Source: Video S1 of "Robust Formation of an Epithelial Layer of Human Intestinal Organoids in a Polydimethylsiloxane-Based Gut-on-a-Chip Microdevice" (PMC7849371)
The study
The authors compare ways of treating the surface of a PDMS (silicone) microchannel so that extracellular matrix (ECM) proteins and dissociated human colon organoid cells can be applied to it. The chip has an upper channel (500 µm high) and a lower channel, separated by a porous PDMS membrane with pores 10 µm in diameter.

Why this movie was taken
It examines a chip in which the overnight drying step after chemical treatment (polyethyleneimine, then glutaraldehyde) was omitted before coating with Matrigel and collagen I. Dissociated cells from a normal donor line (CN136) were seeded in the upper channel and cultured at 30 µL/h for 24 h. Single panel, transmitted light, probably phase contrast; no fluorescent marker is mentioned. This is a z-stack, not a time course: focus moves from the membrane surface up to the ceiling of the upper channel. The z-step is not given, and no scale bar or clock is visible in the frames supplied.

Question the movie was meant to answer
Where, through the height of the upper channel, are the cells located when the drying step is left out?

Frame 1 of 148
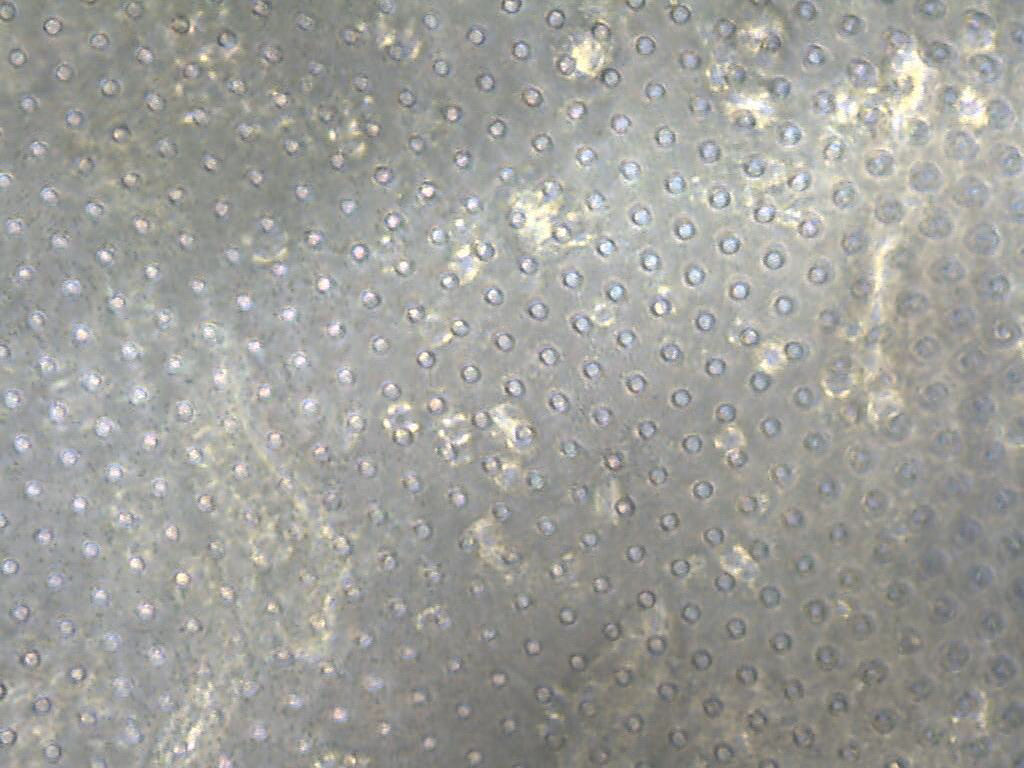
The system is a colon epithelium being rebuilt on silicone. Dissociated organoid cells from a normal donor should attach to a matrix-coated porous membrane, spread, and join into a polarized sheet. Bare PDMS is hydrophobic and holds matrix poorly, so polyethyleneimine supplies amines that glutaraldehyde links to proteins in Matrigel and collagen I; a related colon-organoid chip was dried overnight at 60 °C between these steps (PMC7408321). Human intestinal epithelial cells rely on integrin contact with matrix to hold off anoikis (PMC4219346), so cells without that grip may stay round and die. Here the drying step was skipped, and the focal series asks whether the cells, after 24 h of flow, sit on the membrane or higher in the channel. Successive frames are therefore heights, not times.

At this first level, the membrane carries no continuous epithelium. Its 10 µm pores are sharply resolved over most of the field, with long bare stretches between them; they blur toward one side, so the membrane is probably tilted or bowed there. Most cell material has no firm outline where the pores are sharp: the small rosettes of bright lobes are probably out-of-focus images of rounded bodies above this plane, not clusters of cells on it. Irregular bright patches and an elongated strand could be cell aggregates, debris or matrix, and also look hazy. Viability cannot be judged without a marker. Sparse cells here could mean that few attached or that most are held higher up.

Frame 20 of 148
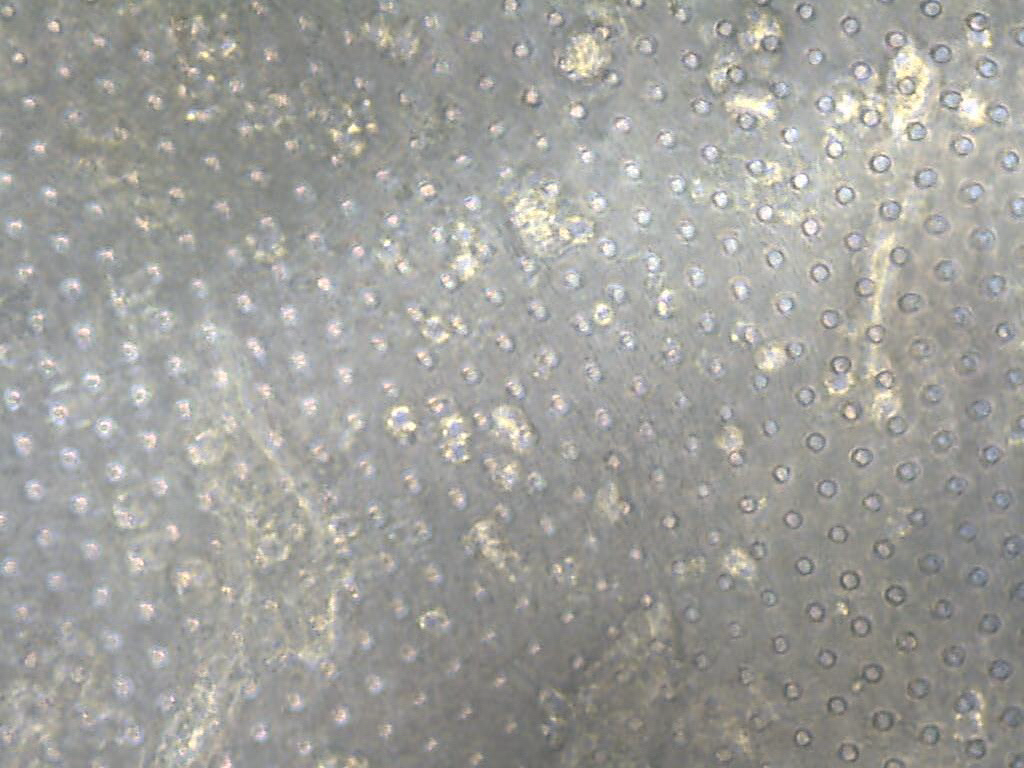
The membrane surface stays largely empty, and most of the cell material over it is still out of focus. As focus rises, the pores in the central area lose their crisp rims, yet the patches among them do not become outlined cells. Their lobes draw closer together and brighten, as expected when focus approaches rounded, refractile bodies that lie higher up. Each rosette could be the image of a single rounded cell, so its bright grains should not be counted as separate cells. The patches keep their lateral positions, and none shows the broad, flat margin of a cell spread on the membrane. Rounding could mean weak adhesion to the matrix or dying cells, which this contrast cannot distinguish.

The granular patch with a faint linear edge gains detail; it could be cells caught in a fold or film of matrix, perhaps poorly anchored Matrigel–collagen, but its composition is uncertain. Pores on the formerly blurred side now come into focus, supporting the tilted or bowed membrane. That newly focused side is also largely bare, so few cells lie in contact with the membrane across this field. How far above it they lie is still open.

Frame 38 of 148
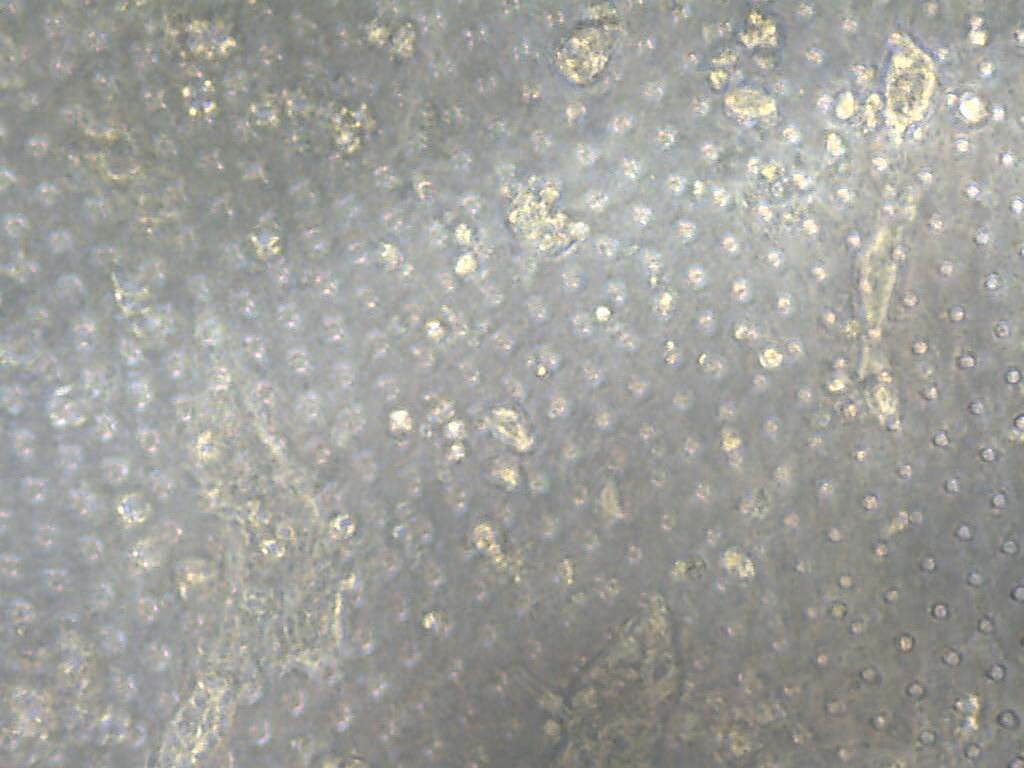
Cells and cell clumps lie above the membrane surface, where they form isolated islands rather than a sheet. As focus rises, most pores defocus into a regular lattice of bright spots; only then do the rosettes between them begin to collapse into compact, bright bodies, and the clumps gain outlines. This order means that these cells are not flattened on the membrane beneath them. Using the 10 µm pores as a rough ruler, the smallest round bodies fit single dissociated epithelial cells, and the larger oval, granular ones probably contain several cells held together by cell–cell adhesion. Their compact form suggests that cohesion outweighs spreading on the matrix, though dying aggregates could look similar.

The elongated strand opens into a tapered, two-edged body, and the granular patches show clearer margins. These could be folded matrix films or partly spread cells, so adhesion is not necessarily weak everywhere. Pores remain sharp at one edge, so the membrane is higher there and this focal plane crosses different heights above it. The material keeps its lateral positions; cells much higher in the channel are not yet shown.

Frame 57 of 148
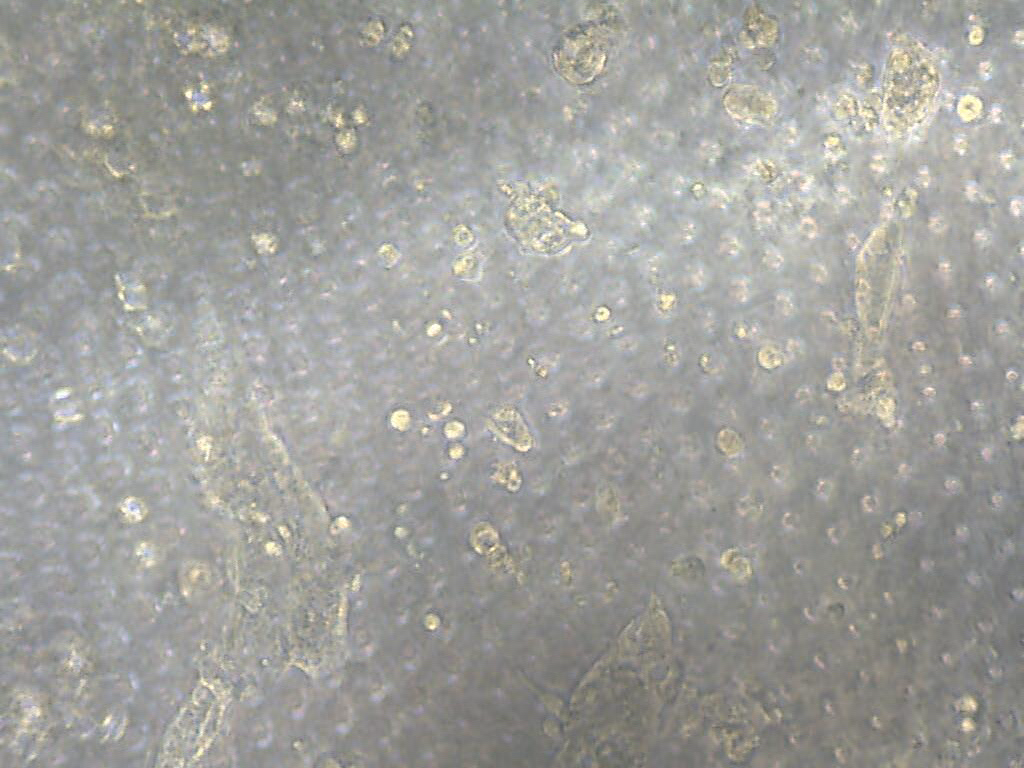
Cells and flattened cell-like material now occupy a layer just above the membrane, still without a continuous epithelium. The pores have blurred into a faint lattice even on the membrane's higher side, while bodies across much of the field sharpen, so this plane has probably cleared the membrane. Speckled patches resolve into single round cells and pairs, and the larger clumps gain continuous outlines with granular interiors, consistent with cohering epithelial cells. Much smaller refractile grains may be fragments of dead cells or debris.

The large granular patch, the tapered body and a pointed, triangular one now have thin, angular margins, some bowed inward between corners. Such outlines suggest sheets under tension between anchor points, either spread cells or matrix film. My earlier view that cohesion outweighs spreading therefore fits only the compact clumps. Because these margins sharpen after the pores have blurred, a raised matrix layer may support them, though its thickness cannot be measured without the z-step. The upper channel remains unexamined.

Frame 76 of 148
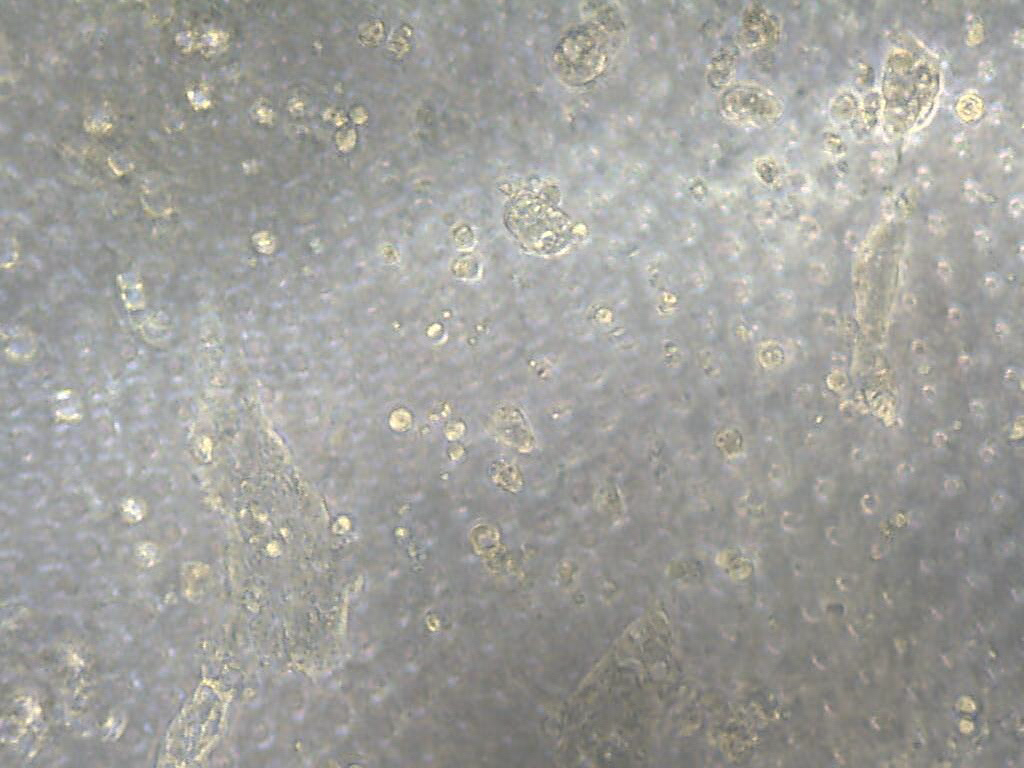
The epithelial clumps prove to be three-dimensional, rising above the thin, flattened material around them. As focus climbs, the large clumps gain firm borders and rounded internal profiles, probably individual cells or vesicles. Over the lower side of the membrane, scattered lobed patches resolve into separate round cells and a small group. Cells there are reaching focus later than many central ones, although the membrane beneath them was passed first, so they are probably held farther above it. The triangular and tapered bodies lose some of their crisp margins, so parts of them lie lower; but those margins sharpened only after the pores beneath had blurred, so a raised film remains possible.

The clumps' height is consistent with cells that hold to each other more strongly than they spread on the coating, although incomplete dissociation before seeding would also leave multicellular pieces. Some central single cells are already softening, so the cells do not share one level. The faint pore lattice persists and lateral positions hold; the channel farther above remains untested.

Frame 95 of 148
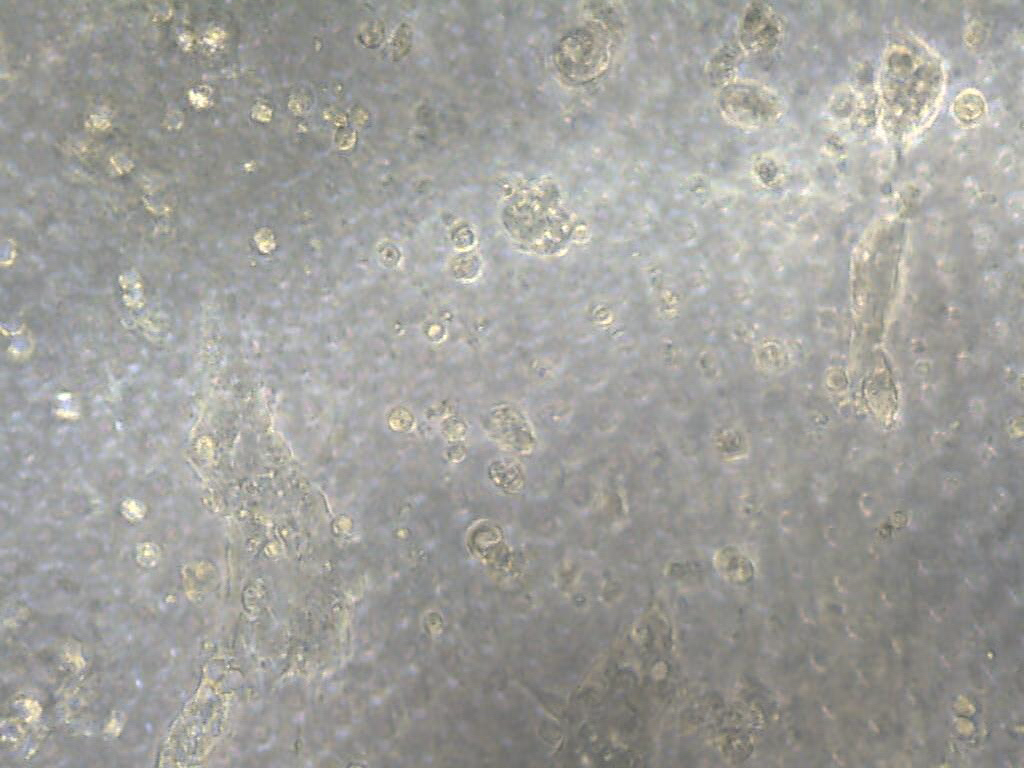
The flattened material is more connected than it first appeared and spans a range of heights. As focus climbs, the tapered body regains a firm two-edged outline. A lens-shaped, granular body sharpens at one end, and a thin dark strand runs from the other toward the large clump. A raised or tilted matrix film is therefore plausible. By the pore ruler the tapered body is about 80 µm long, or about 130 µm with its lens-shaped end, long for one epithelial cell, so it is probably several stretched cells or a matrix fold under tension.

Some tiny grains in the central area fade, so they lie lower, while several nearby single cells gain crisp rims. The central clump's smooth outline gives way to knobbly, rounded profiles, probably the upper surfaces of cohering cells. Pores remain as a blurred lattice, and no separate cell layer has emerged higher in the channel.

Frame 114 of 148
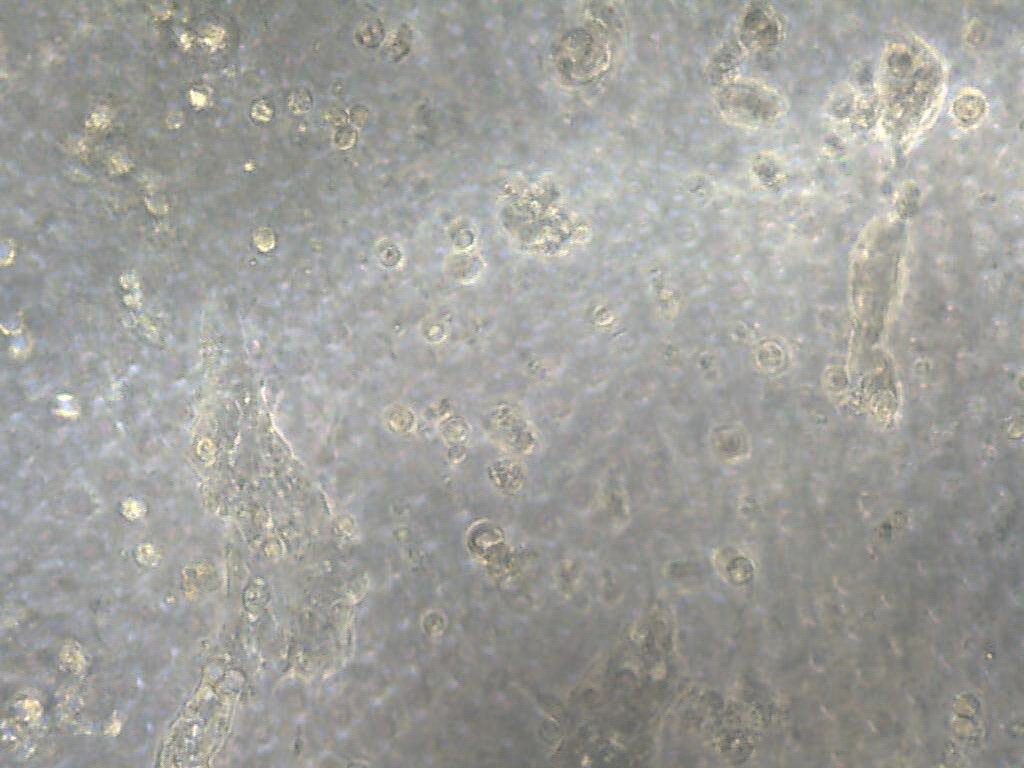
Cells and flattened material continue upward through a thick, uneven zone, rather than ending in one layer. The large granular patch now shows sharper converging edges near its pointed end, with round cells clearer along it, as expected of a wrinkled matrix film carrying cells, or of stretched cells pulling on one another. Single cells over the lower side of the membrane gain crisp rims while central ones soften into haloes. A small round body sharpens on the strand beside the tapered body, whose lens-shaped end now looks knobbly, so that end is probably a small cell cluster rather than a single spread cell.

Bodies are still coming into focus late in the stack, so some could sit well above the pores. Membrane tilt cannot explain this order: cells resting on a tilted membrane would sharpen first over its lower side, whereas here those sharpen last. Poorly anchored Matrigel–collagen forming a web above the undried coating could hold cells at such staggered heights, although thick clumps would also contribute. No separate ceiling layer has appeared.

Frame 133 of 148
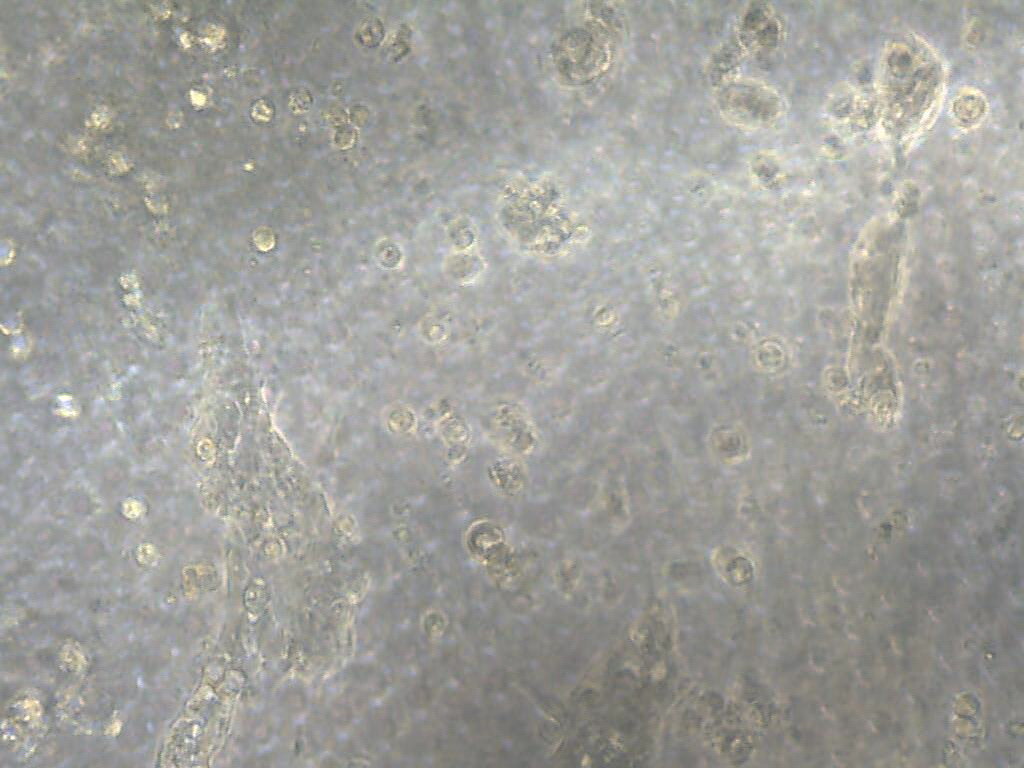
The cells and the films or sheets around them barely change over this interval. A slight further refocusing fades in the first few frames, and then round cells keep the same rims and haloes, the knobbly clumps the same profiles, and the large granular patch its converging edges. Focus has therefore probably stopped, so these frames add almost no new height to the survey.

The unchanged positions do suggest that the cells are held, by matrix, by a channel surface or by one another. In a related chip, medium in a 500 µm-high channel averaged about 40 µm/s at 50 µL/h (PMC7408321), so loose cells would be likely to drift at 30 µL/h if flow were running. Whether it was running during imaging is not stated. The cells may float above the membrane, but they do not appear to be free in the medium.

If the stack is close to its end, as the frame count suggests, this plane could lie near the ceiling. The missing z-step leaves that open, and the cells in view are the same ones seen lower down, not a new population.

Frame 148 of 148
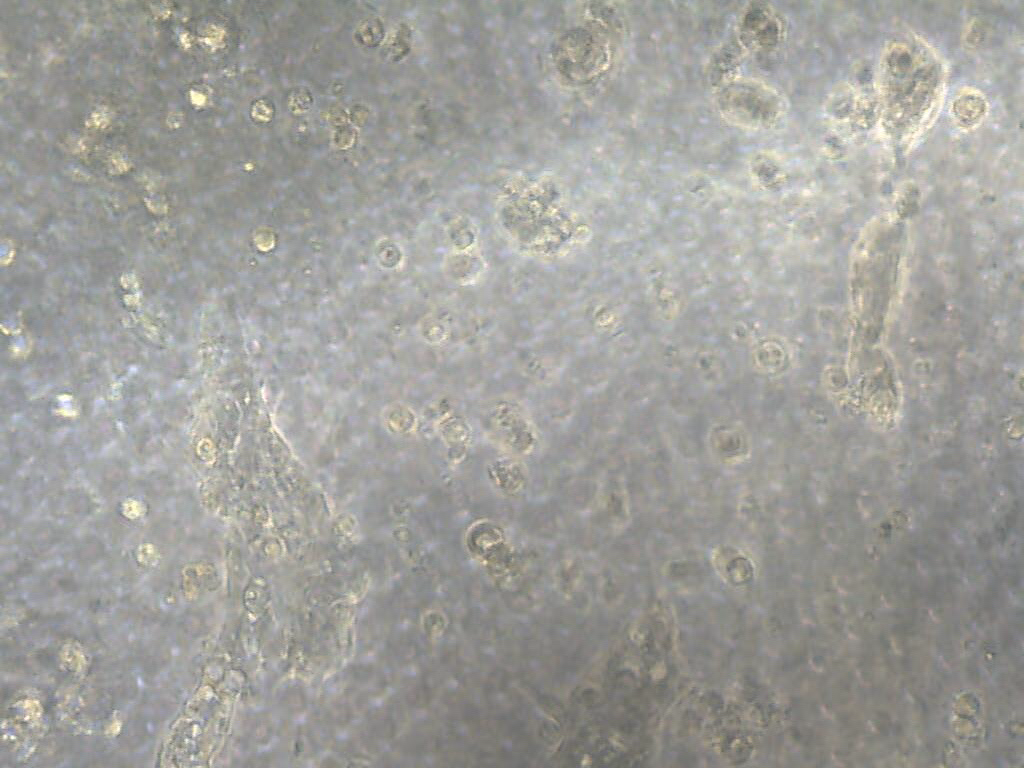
The cells and films again show no resolvable change through the end of the stack. Rounded single cells, knobbly clumps and the wrinkled granular patch keep their positions and focus, so the focal plane has probably stayed still.

The stack is described as ending at the channel ceiling, but no new layer of cells marks that surface here. The bodies in focus are those that gradually sharpened on the way up, and a faint trace of the blurred pore lattice remains. They are therefore better read as cells suspended at several heights above the membrane than as cells attached to a ceiling 500 µm away. No continuous epithelium appears at any level sampled.

One likely cause, and the one given in the movie's legend, is that without drying the Matrigel–collagen formed a web-like scaffold in the channel instead of a thin coat on the membrane. Cells caught in such a web would stay rounded or clumped and never meet as a sheet; the wrinkled patch, strands and angular films fit that picture, though they could include stretched cells. Without a dried control, a matrix stain or the z-step, this movie cannot show that omitting drying caused the distribution.

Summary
Normal-donor colon organoid cells should grip Matrigel and collagen I on the membrane through integrins, spread, and join into a polarized sheet. After 24 h of flow they had not formed one at any height shown. The series contains one time point, so frames stand for heights. At frame 1 the pores are sharp over most of the field and the cell material is only hazy patches and lobed rosettes, the out-of-focus images of bodies above. By frames 38–76 the pores defocus and the same patches resolve into single round cells, cohering clumps and film-like bodies with angular margins. By frame 114 central single cells have softened into haloes while cells over the lower side of the membrane are crisp, and the granular patch shows wrinkled, converging edges. From about frame 120 nothing changes, so the focus had stopped; the cells do not drift, so they are probably held. The cells therefore stay mostly rounded or clumped in a thick, staggered zone above the pores. Matrix that formed a web in the channel instead of a coat on the undried surface, the reading in the movie's legend, would explain this, but dying cells or poor dissociation could contribute.

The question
Mostly answered in relative terms. The cells are suspended at several heights above the membrane, not spread on it: compare frame 1 (pores sharp, cells hazy) with frames 57, 76 and 114 (cells sharp, pores blurred). No cell was convincingly seen flat on the membrane. Because the patches at frame 1 are already compact and a trace of the pore lattice survives to the end, these cells are probably tens of micrometres above the pores rather than hundreds, so attachment to a ceiling 500 µm away is not established, even though the last plane is described as the ceiling. Absolute height needs the z-step; blaming the missing drying step needs a dried control.

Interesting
First, the gap between cells and membrane seems wedge-shaped. The membrane is higher on the side whose pores sharpen late (about frames 20–38), yet cells over the lower side focus later (about frames 76–120), the opposite of what cells resting on a tilted membrane would do. The cells may ride a lifted matrix film. Moderate confidence; test with fluorescent collagen or laminin staining and calibrated confocal stacks.

Second, the tapered body, about 80 µm long by the pore ruler and about 130 µm with its end cluster, is linked by a strand to a clump (frames 76–148), suggesting tension through cells or a matrix fold. Low confidence on which; test with EpCAM, vimentin and F-actin staining, and with myosin inhibition to see whether it relaxes.

Third, large clumps contain rounded internal profiles (frame 76). These could be packed cells, vacuoles in dying cells, or early lumens, which would mean organoid-like growth was favoured over a monolayer. Low confidence; test with ZO-1, E-cadherin and caspase-3 staining, and time-lapse from seeding.

